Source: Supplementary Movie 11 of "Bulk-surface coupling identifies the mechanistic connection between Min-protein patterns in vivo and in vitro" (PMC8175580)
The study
The authors put purified E. coli MinD and MinE, with ATP, into wide, flat microchambers whose inner walls carry a supported lipid bilayer. They vary chamber height (2 to 57 µm) and the MinE:MinD ratio (0.5 to 3, MinD fixed at 1 µM) and image the proteins on the membrane. There are no cells.

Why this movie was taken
It belongs to a set (Movies 11 to 14) accompanying the survey of heights and ratios. MinD-Cy3 is green and MinE-Cy5 is red; overlap looks yellow to orange. The frame appears to be a grid of separate recordings, six columns by five rows, probably height by ratio. No labels are visible, so the axis order is unsure. Black squares hold no recording, and some recordings seem to end earlier than others. Imaging began 30 min after injection, at 30 to 60 s intervals; no clock or scale bar is visible.

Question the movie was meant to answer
What do the membrane protein patterns look like, and how do they change over time, in the different conditions shown?

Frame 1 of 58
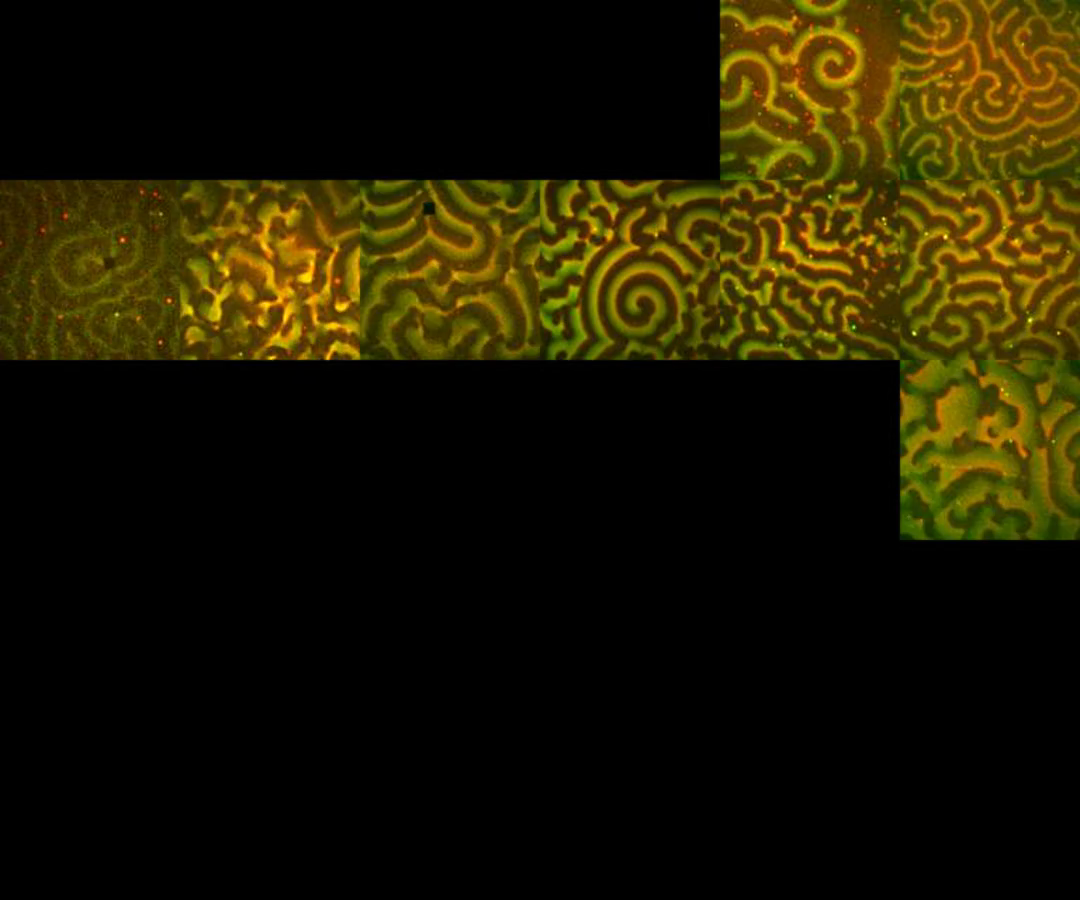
The system is a two-protein reaction cycle on a lipid bilayer. From other work, ATP-bound MinD binds the membrane and recruits more MinD as well as MinE; MinE then triggers ATP hydrolysis, releasing MinD into solution, where it must exchange ADP for ATP before rebinding. Chamber height sets the volume of solution feeding each area of membrane and how strongly the floor and ceiling membranes communicate through it, while the MinE:MinD ratio shifts the balance between attachment and release. The survey asks how these two variables select a pattern.

Thirty minutes after injection, the proteins have already organised in all nine recordings. One chamber carries a large, regular spiral and another several looser ones, while others hold mazes of short, broken bands. In one, bound protein covers broad domains separated by narrow depleted channels; in another, only faint, thin rings stand out, so membrane enrichment there is probably weak. Many bands are polarised, with a MinE-rich rim along one edge and MinD fading out on the other. In known Min waves MinD leads and MinE builds up at the rear, so these are probably travelling toward their MinD-rich side, though one frame cannot show movement. One maze breaks into fragments beside a nearly bare patch, so patterning can also vary within a chamber.

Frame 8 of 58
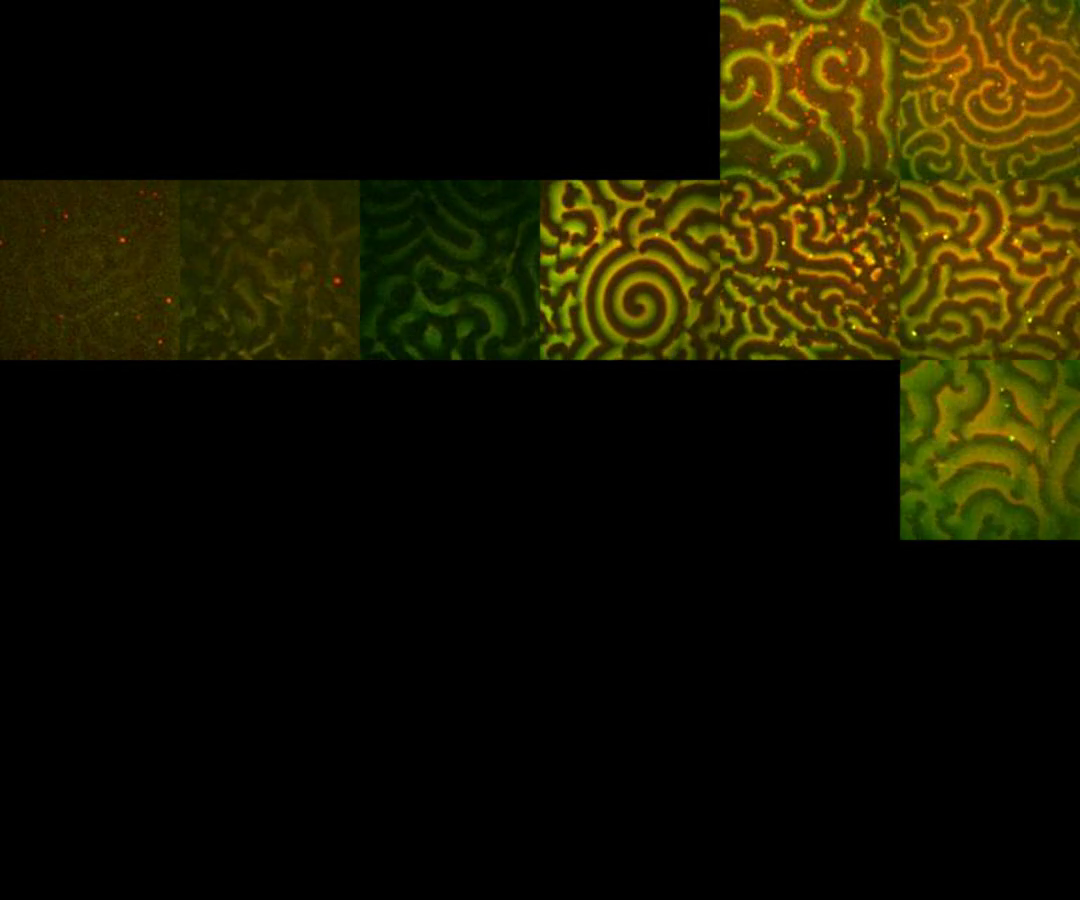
The Min cycle keeps running, and the membrane bands turn over within established patterns. The large spiral keeps its centre, but from frame to frame its arms reappear about two-fifths of an arm spacing closer to that centre, toward their MinE-rich side. MinD should lead and MinE trail (PMC3854456), so the waves probably run outward and the inward steps are an illusion of sparse sampling; the spiral would then turn once in about 1.7 frames. In the chamber with looser spirals, a tight coil and a wider arc alternate about every four frames, and the bare margin fills and clears with them, so these are phases of one cycle and that membrane can still bind protein. The broad-domain chamber gains order: its irregular patches become longer curved bands with MinE-rich rims, probably as neighbouring waves meet and entrain one another.

Three neighbouring recordings dim progressively, and in one MinE-Cy5 falls to about a sixth while MinD-Cy3 only halves. Because bands persist while the background dims too, photobleaching is more likely than collapse of the cycle. These may be shallow chambers, whose small solution volume holds few unbleached molecules to replace bleached ones; protein loss cannot be excluded.

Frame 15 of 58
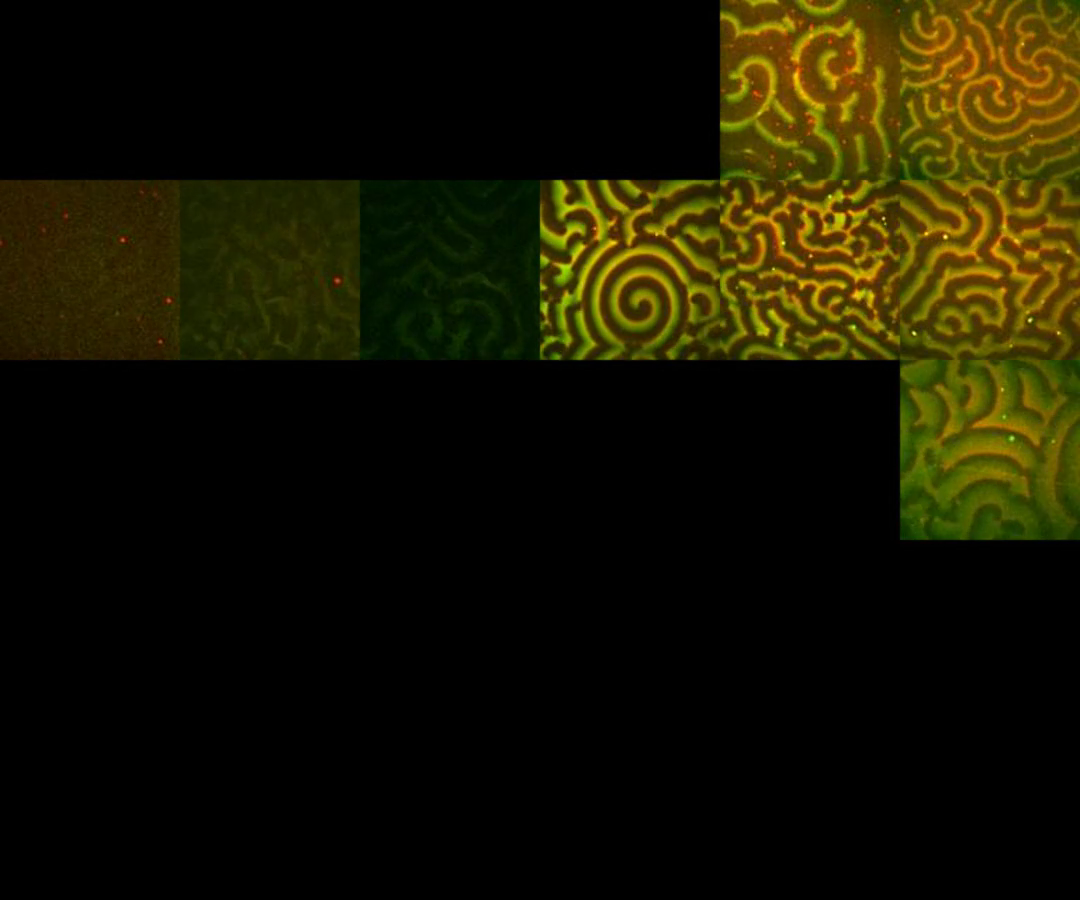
The Min cycle is still turning over while each chamber keeps its own pattern type. The large spiral holds its core and extends slightly at the expense of neighbouring broken bands, as expected if its MinD-rich outer edges lead waves outward. In the looser-spiral chamber, converging bands enclose a small loop that shrinks and fades, then the sequence repeats about four frames later. This fits colliding waves annihilating, probably because each meets the MinE-rich, recently emptied zone behind the other.

In the fragmented maze, the disordered side fills with both proteins and empties into specks on alternate frames, and the whole field's bound MinD rises and falls by about a tenth with it. The bare patch noted earlier was therefore probably caught in a depleted phase rather than being unable to bind MinD. Membrane over a wide area seems to exchange protein with the solution nearly in step there, instead of handing it along as an ordered wave.

The three dim recordings fade further, and the ring pattern is almost undetectable. There MinD-Cy3 drops by about a fifth in a single step and then holds roughly level, while MinE-Cy5 barely changes. A step suits a change in the recording better than steady loss of MinD, though weakening membrane binding cannot be excluded.

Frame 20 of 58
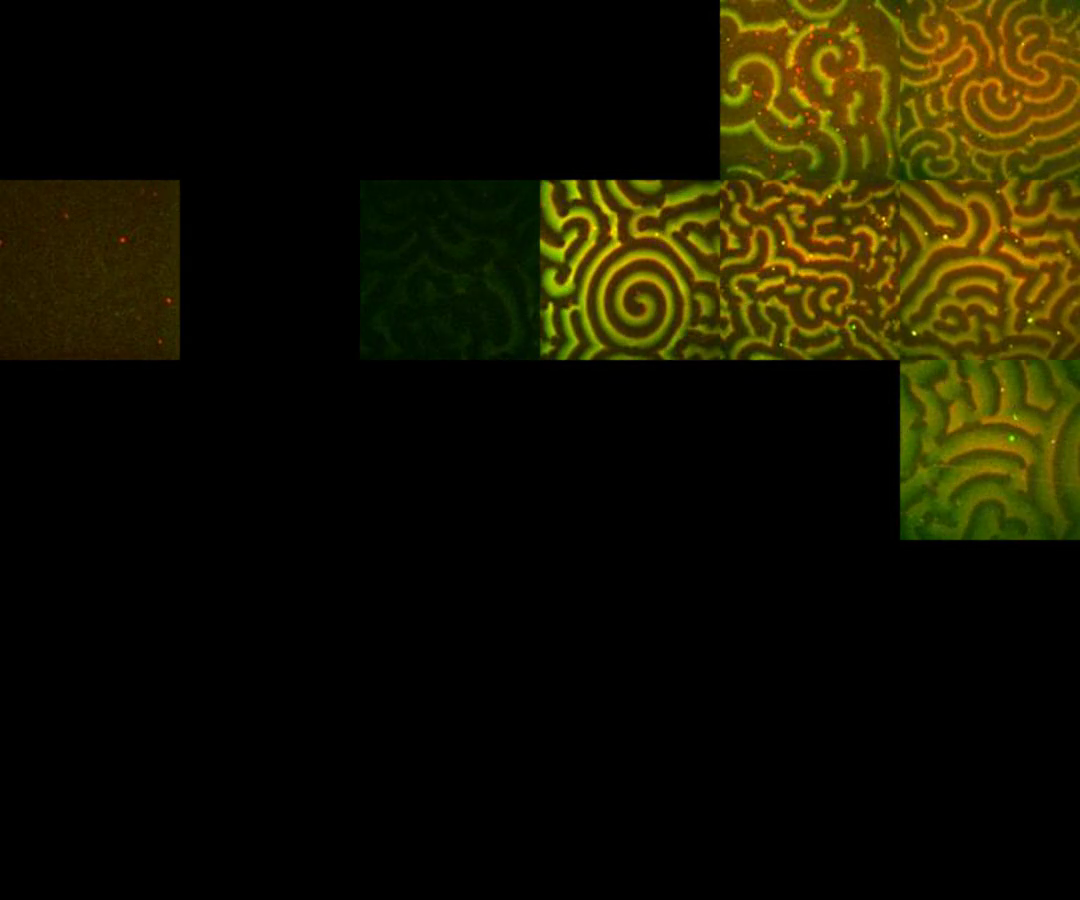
The Min cycle now mostly reinforces wave order where it already exists. The large spiral keeps its core while the short bands around it join into fewer, longer ones, and the broad-domain chamber replaces some wedge-shaped patches with nested arcs that still carry MinE-rich rims. Neighbouring waves are probably falling into step as fronts merge or annihilate. The looser spirals also hold their hooked tips, which suggests stable rotation centres.

The fragmented maze gains longer bands too, but its restless side still empties almost completely, and at one spot both proteins fill a compact domain that then breaks up again. Local attachment and release therefore keep cycling there without settling into a lasting wave.

One dim recording disappears in a single step although its faint bands were still rearranging, so the recording probably ended rather than the reaction. In the ring chamber MinD-Cy3 dips for one frame and recovers, with no lasting change in its balance against MinE, so nothing there points to selective loss of MinD.

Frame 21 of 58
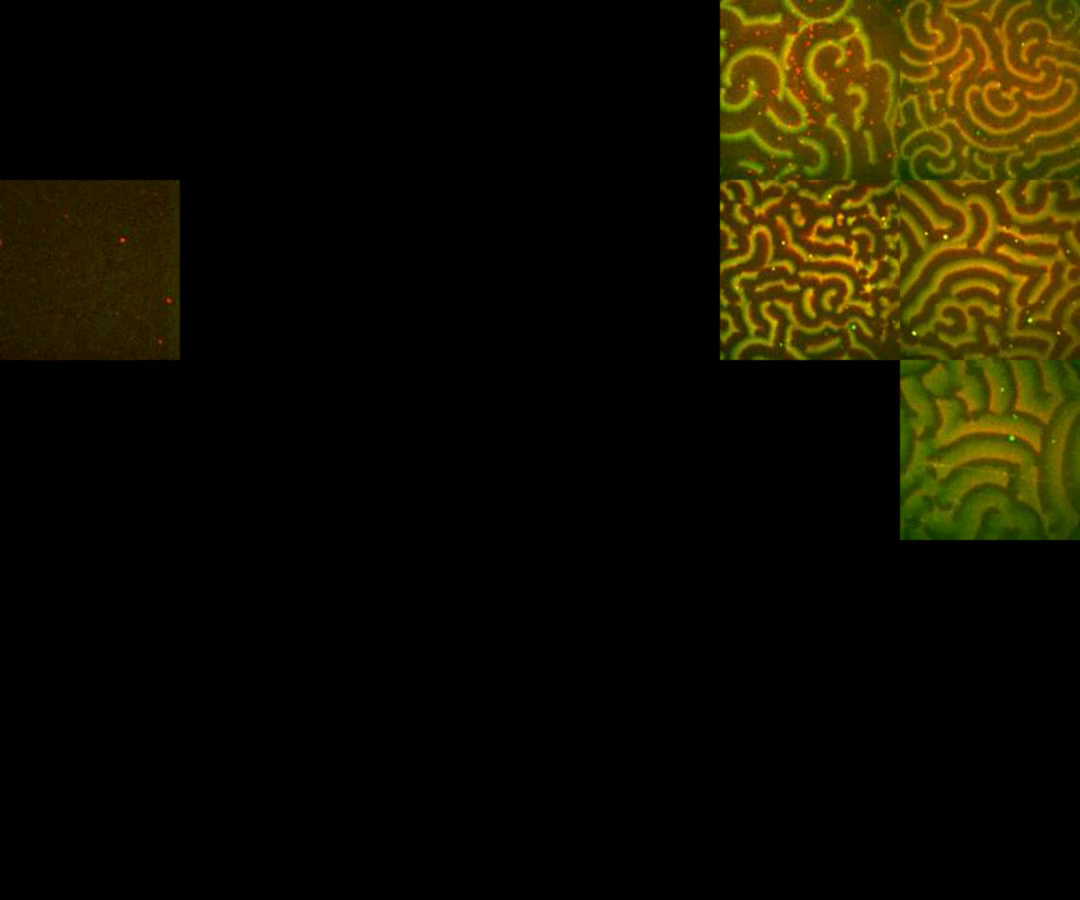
Nothing here suggests that the Min cycle stopped in the large-spiral chamber. Its bands were strong, with MinE-rich rims and an intact rotating core, until the recording vanished in a single step together with its dim neighbour. Membrane unbinding would leave a diffuse protein signal from the solution rather than complete blackness, so both recordings probably just ended. The spiral therefore lasted as long as it was observed, but its later fate is unknown.

In the six remaining recordings, the proteins keep redistributing without changing pattern type. In the looser-spiral chamber, a hooked band opens into a wider arc, consistent with MinD recruitment at its outer edge while MinE clears the inner side. In the fragmented maze, the restless patch now holds short pieces and compact spots among longer bands, so wave order there is still local. The broad domains keep their nested arcs and MinE-rich rims. The ring chamber shows no clear membrane pattern, only diffuse signal and persistent specks, probably aggregates.

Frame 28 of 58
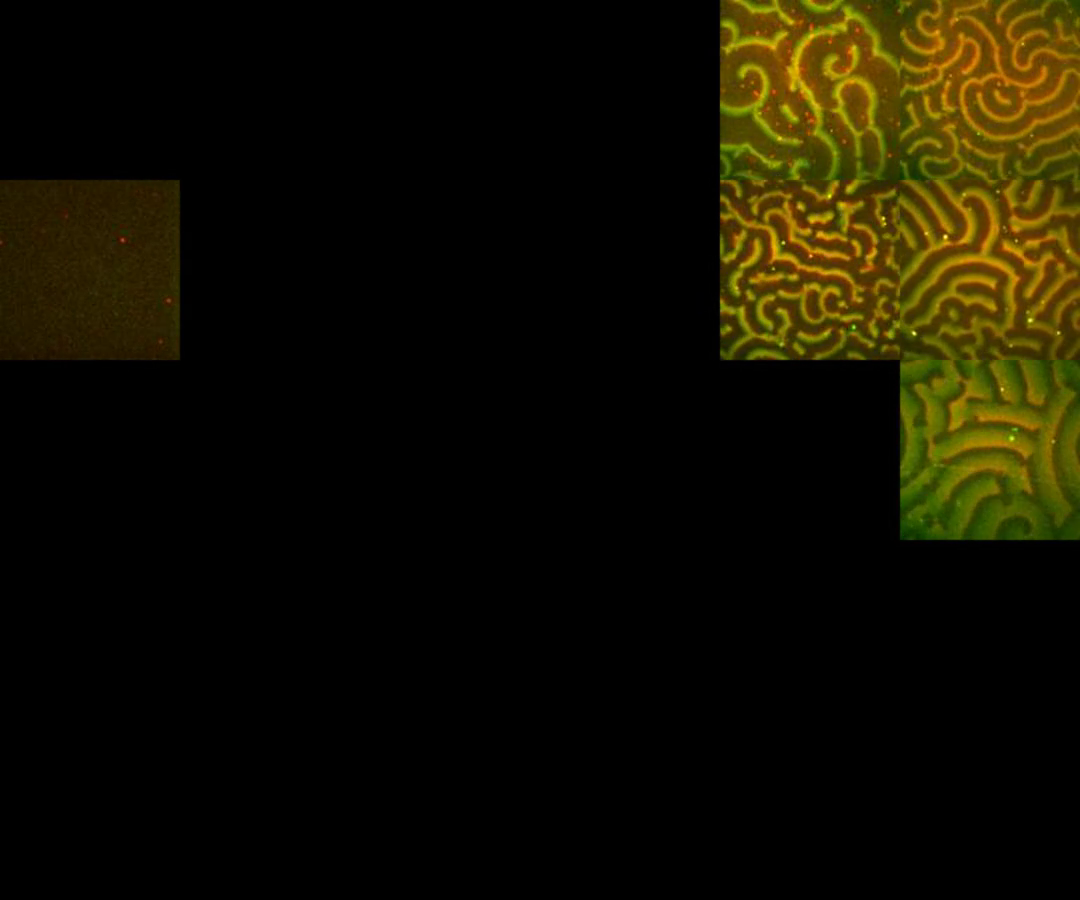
The looser-spiral chamber is turning over repeatedly rather than being remodelled. A small hooked band expands toward its MinD-rich outer edge, closes into an arch against its neighbours, and is replaced by a fresh stub. Almost the same layout returns after about five frames, where early in the movie it took about four. The outward growth supports MinD recruitment ahead of the band and MinE-driven release behind it. Five frames is only an apparent period, because sparse sampling could hide extra turns, but its lengthening suggests that the cycle itself is changing speed.

In the fragmented maze, MinE-rich remnants in the restless patch twice give way to a MinD-rich domain, four frames apart, as expected if MinD rebinds once MinE has cleared. That domain appears at the same spot but its shape differs each time, so the spot fills and empties repeatedly without becoming a rotation centre.

The neighbouring spiral keeps its core, and the stripes and broad domains keep their nested arcs. The ring chamber still shows no clear pattern.

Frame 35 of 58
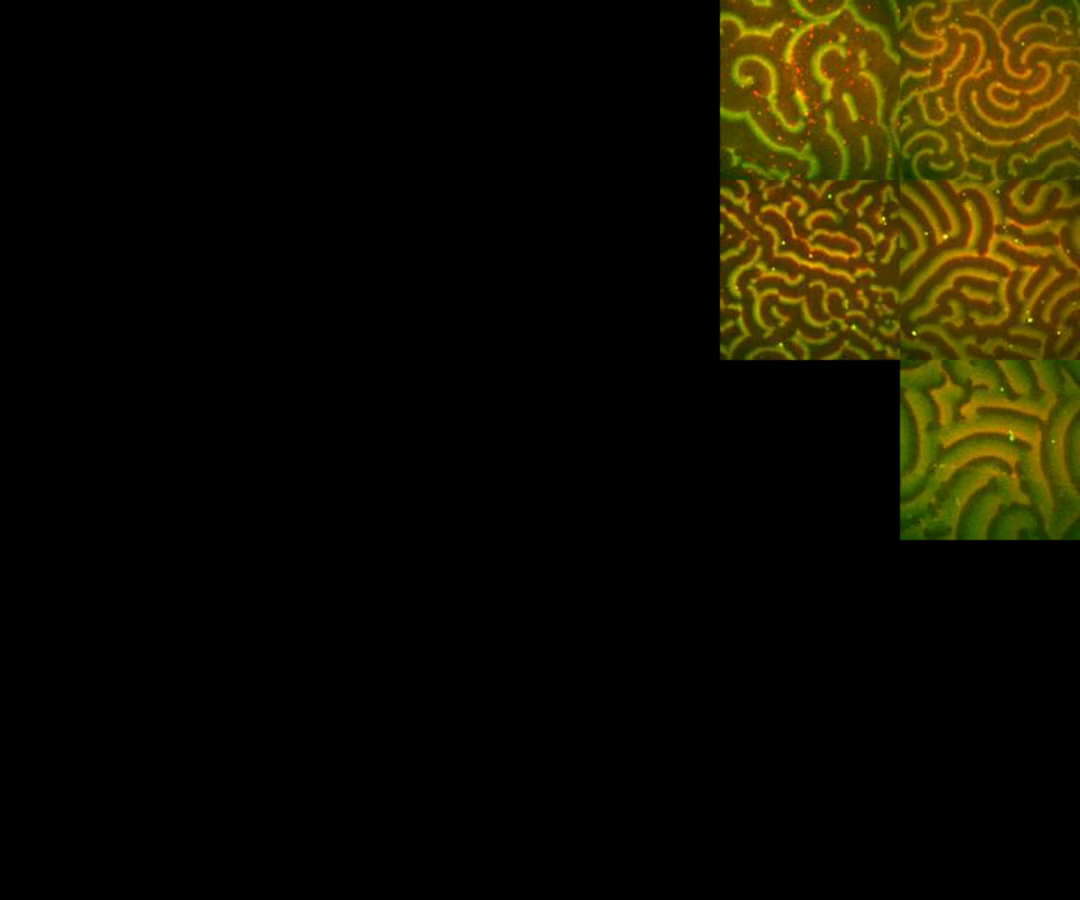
The Min cycle in the looser-spiral chamber now repeats its form closely, as if rotating about fixed tips. The closed arch, the freed hook and the wider arc each return about five frames after they first appeared, with the neighbouring bands nearly in place. Extra turns between frames remain possible. Such repetition shows that MinD recruitment and MinE-driven release still alternate in the same order at the same places. It does not show a constant rate, since the same sequence took about four frames at the start, so some gradual change in ATP, active protein or membrane cannot be ruled out.

The restless patch in the fragmented maze also refills, forming a compact domain of both proteins twice, four frames apart and at the same spot as before. Each domain is gone by the next frame. Its timing is therefore fairly regular, yet it sends out no lasting wave, and elongated bands now occupy the surroundings.

The neighbouring spiral keeps its core. Broad domains keep their MinE-rich rims, but a curled one opens into an arc. The ring chamber vanishes in one step from unchanged diffuse signal, so its recording probably ended; whether its faint pattern had truly died or only bleached remains unresolved.

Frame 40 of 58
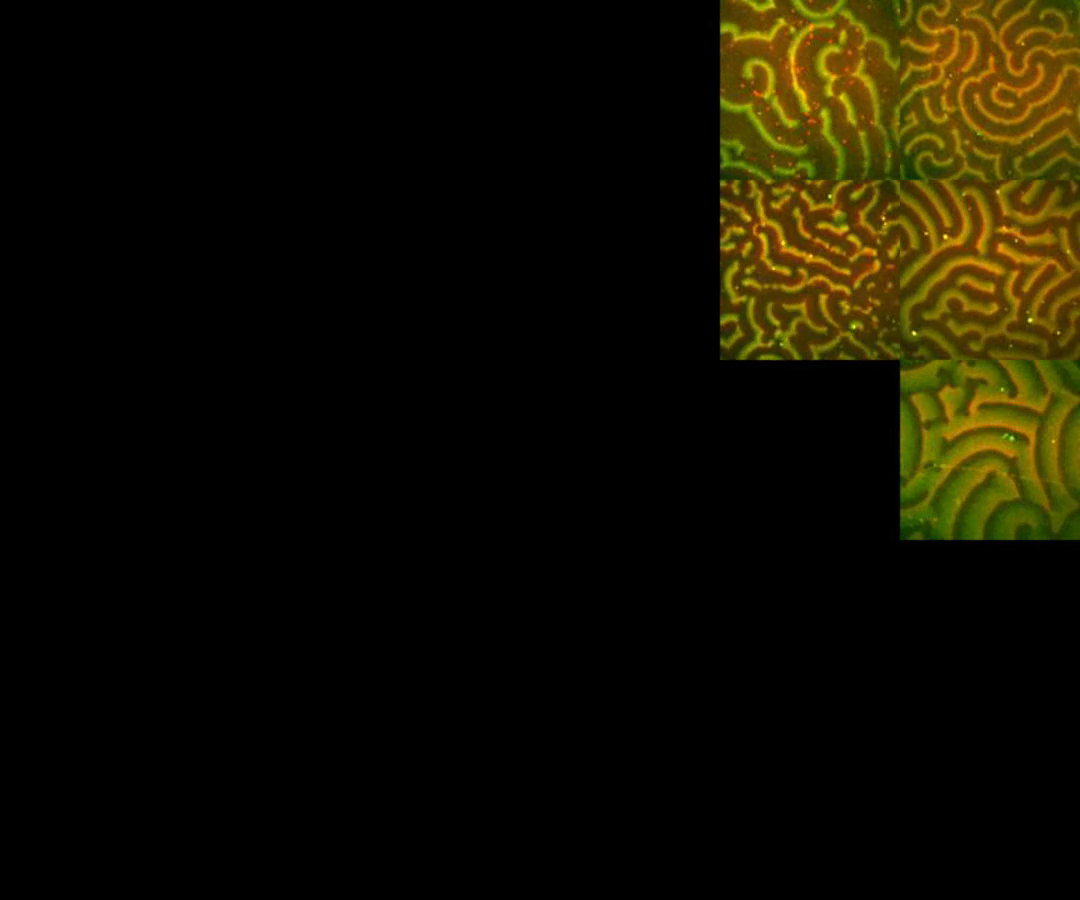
The Min cycle keeps its pattern type in all five remaining chambers, but the looser-spiral chamber takes longer over each apparent turn. Its left-hand hook widens over about two frames and opens, and after five frames the new hook and the bands around it are still short of their earlier stage, although the sequence itself is the same. On the opposite side, short bands lengthen and briefly join into a closed cell before separating again. MinD recruitment at the fronts is probably linking bands there, while MinE-driven release reopens the gaps.

In the fragmented maze, the restless patch again gathers both proteins into a compact spot for one frame, four frames after the last. A small MinD-rich patch is there in the next frame. MinE should be the last to leave, so this may be fresh MinD binding rather than a remnant. Bands near one side of that chamber also repeatedly break into specks, so disorder is not confined to the patch.

The neighbouring spiral keeps its core and the stripes change only locally. One broad domain curls at its end, perhaps turning around a free tip, while its neighbours keep their MinE-rich rims.

